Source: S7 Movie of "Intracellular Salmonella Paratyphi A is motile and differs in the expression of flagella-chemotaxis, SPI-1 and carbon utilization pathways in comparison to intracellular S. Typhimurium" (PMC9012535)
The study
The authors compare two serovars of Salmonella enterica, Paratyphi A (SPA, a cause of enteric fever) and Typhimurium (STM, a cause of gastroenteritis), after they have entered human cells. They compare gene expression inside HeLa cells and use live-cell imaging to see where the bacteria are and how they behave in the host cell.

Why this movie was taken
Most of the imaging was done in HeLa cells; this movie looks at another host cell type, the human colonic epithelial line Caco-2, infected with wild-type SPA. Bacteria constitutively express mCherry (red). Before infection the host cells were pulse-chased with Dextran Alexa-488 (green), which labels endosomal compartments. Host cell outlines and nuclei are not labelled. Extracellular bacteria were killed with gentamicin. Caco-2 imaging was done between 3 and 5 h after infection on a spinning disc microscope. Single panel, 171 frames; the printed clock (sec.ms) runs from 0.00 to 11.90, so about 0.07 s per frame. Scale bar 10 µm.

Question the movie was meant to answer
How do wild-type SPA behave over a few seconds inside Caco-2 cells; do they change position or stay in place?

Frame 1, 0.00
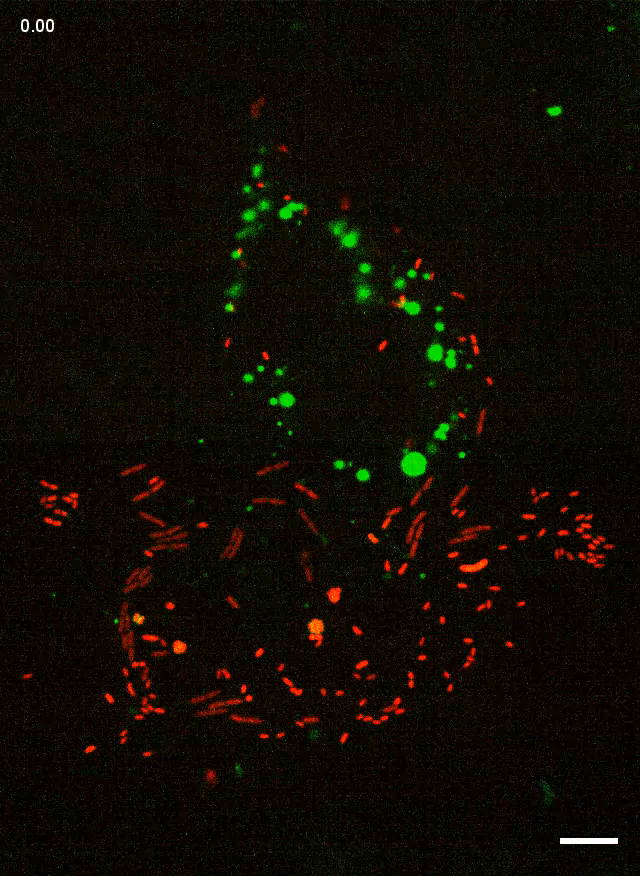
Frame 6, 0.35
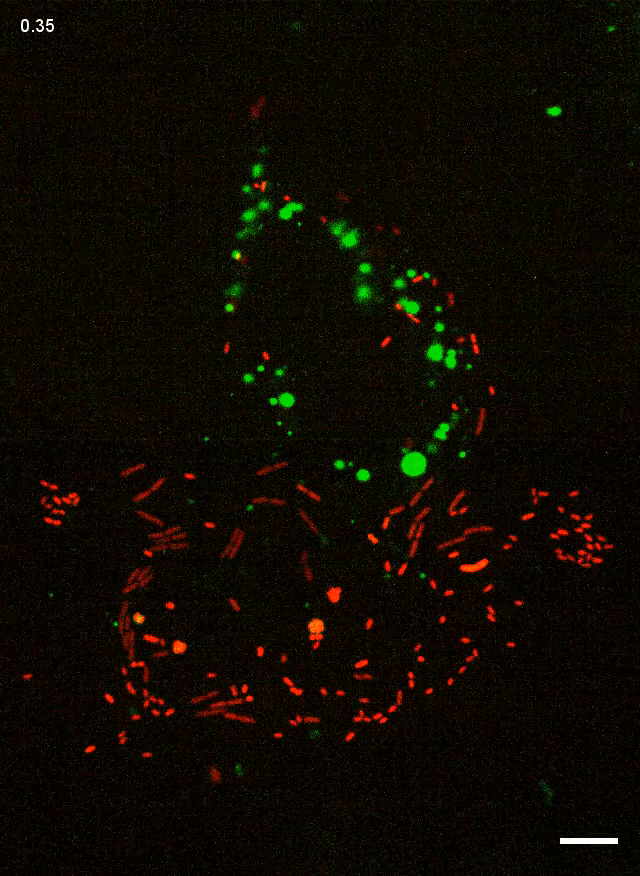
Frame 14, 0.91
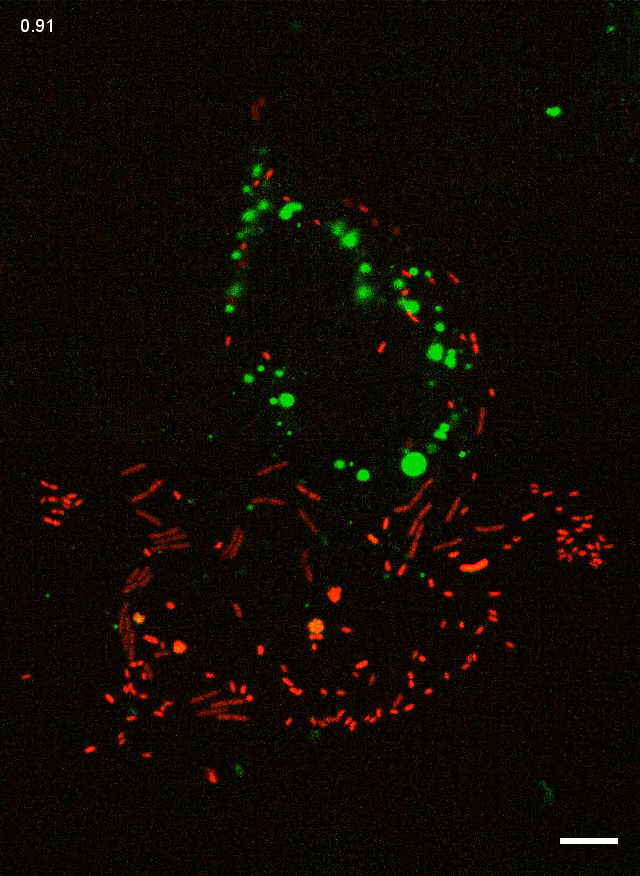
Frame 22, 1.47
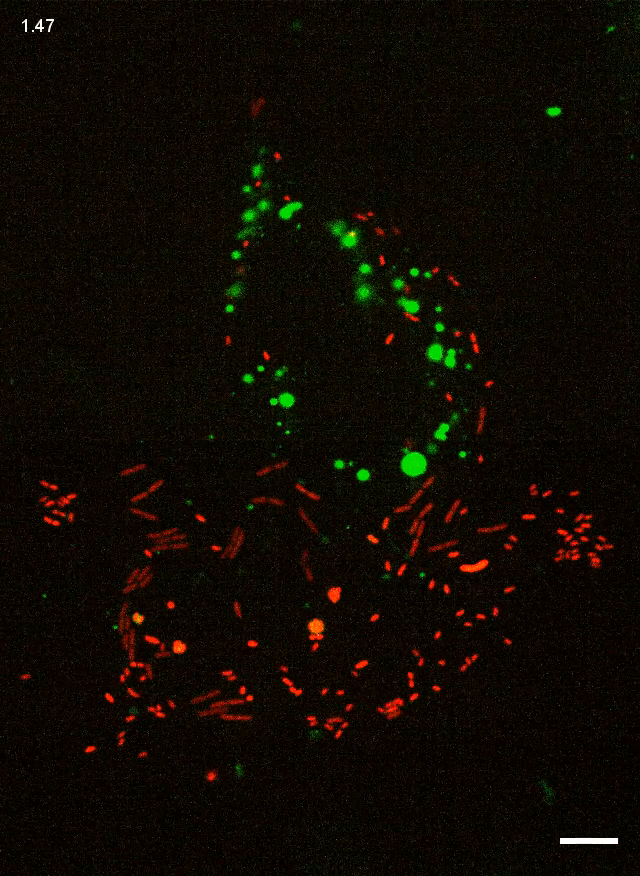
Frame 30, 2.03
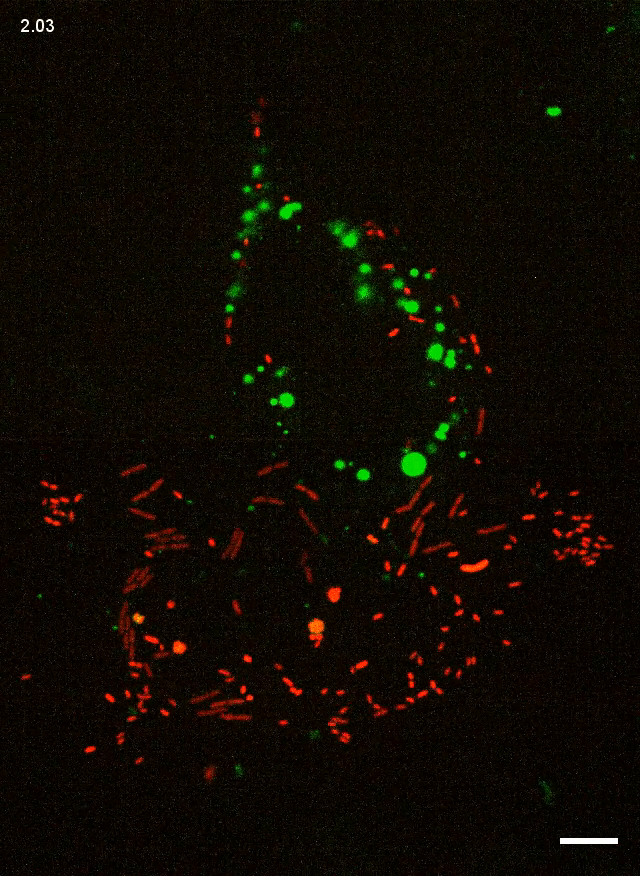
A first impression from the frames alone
Two bacterial forms differ in length, mCherry, movement and location. Short bright rods turn and dart; long dim rods mostly rest, and when they move they slide along their own axis. The forms are also partly sorted in space: the lateral groups and the arc are mostly short, whereas long rods lie in bands and parallel pairs. Gradual growth alone would be expected to give a continuum, so this may be two physiological states (growing and diluting mCherry versus flagellated and non-growing), or bacteria that entered different host cells at different times. A growth-motility split in one infected field would be a notable form of division of labour.

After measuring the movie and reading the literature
Short bright and long dimmer Salmonella share one field
In one filmed field of human gut cells, Salmonella Paratyphi A occurs mostly as short bright rods with a minority of longer, dimmer ones, which may be bacteria that have not yet resumed growth beside some that have, although growth itself was not filmed and members of both groups move.

Three tests that the proposed growth-motility split needs could not be run: following growth for hours, reading flagellin in live bacteria, and marking host membranes. Those tests that could be run do not favour it.

What is seen is one Caco-2 field with at least two overlapping groups of Paratyphi A in 4 of 4 sampled frames. Most rods are about 1.45 um and bright; a minority of 22-31 fitted rods per frame are about 2.6 um and roughly half as bright. Short rods are almost never dim (7 of 303 counts). Long rods are not always dim, however (60 of 113 exceed the dim cut), and three components fit better than two in all four frames, so exactly two forms is too strong. Focus does not explain the dimness, and none of 90 long tracks changed length class. Long rods are clustered and are missing from the lateral groups.

Movement differs on average: 0.21 um/s in 33 long dim tracks against 1.25 in 218 short ones, with 39 long brighter tracks between them. Yet outside the left zone, long and short rods spend the same share of time above 1 um/s, 0.39 each. Sustained fast steps occur in 8 of 33 long dim tracks, and one dim rod covers about 15 um. Short rods rest for 36% of track time. The contrast is thus largely local, and crowding or body length may produce it (inference).

The likeliest cause is uneven exit from stationary phase. SPA came from a 16 h stationary culture, was imaged at 3-5 h, and gains few colonies in HeLa before 6 h. Short rods would be near the inoculum state; long ones would have regrown and diluted a similar total of mCherry (ratio 1.02-1.39). Parallel bundles of about four to eight look like young clones. None of this growth is visible in 12 s, and niche or host cell may cause the sorting.

Repetition is poor: 1 of 7 clips in HeLa or U937 shows longer-is-dimmer, 1 shows the opposite and 5 show no clear relation. There is no second Caco-2 movie. The paper uses this movie for motility only; its Caco-2 flagellin panel cannot be matched to length, and its counts are per HeLa cell. Dormant beside active S. Typhimurium in Caco-2 is known (PMC8115778), as is low biosynthetic response in many intracellular SPA (PMC8244875). What remains is a modest new example, described in one field.

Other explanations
1. Different niche, host cell or entry time as the main cause, 0.22. For: sorting in 4 of 4 frames. Against: both groups lie within microns in the left and right bands. Untested: no membrane label. It may coexist with uneven regrowth.
2. Growth-motility split, 0.06. For: 0.21 vs 1.25 um/s, and less turning. Against: equal time above 1 um/s outside the left zone (0.39 vs 0.39); 8 of 33 long dim tracks with sustained fast steps; short rods at rest 36% of track time; long brighter rods intermediate. Own flagellar propulsion of long rods is inferred.
3. Plasmid copy or expression variation, 0.08. Against: brightness falls in long rods while integrated signal stays similar. For: the 60 of 113 long rod-counts above the dim cut.
4. Focus, bleaching or display artefact, 0.04. Against: similar edge slopes, stable length class in 90 of 90 tracks. Saturation can distort the number of components.

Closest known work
Nearest opened: PMC8115778 (passages), S. Typhimurium dormant beside active bacteria in epithelial cells including Caco-2, by reporters; differs in serovar, vacuolar dormant bacteria and no swimming. PMC8244875 (passages): only a fraction of intracellular SPA is biosynthetically inducible, and reporter-positive and -negative bacteria share host cells; no length or movement comparison. PMC9012535 is the source (opened). Abstracts only: PMC5632677, PMC3374820 (mixed growth rates in epithelial cells), PMC8858994, PMC4822139 (uneven regrowth from stationary phase in E. coli). Left as new: only the description, in one field, of length and brightness groups among swimming SPA and their spatial sorting.

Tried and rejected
Half-peak segmentation and two ridge detectors merged or fragmented rods. A check gave only an overlay and stopped; rerun with fewer thresholds. A second followed long rod stayed at rest and jumped to neighbours, so its path is not used; high speed percentiles of the first include gap jumps and are not used. Focus as cause rejected. Exactly two forms rejected: three components fit better jointly in 4 of 4 frames. Paper text was first read before the last measurements. My first version called the observation confirmed and said three components were better only 'often'; both are corrected here.

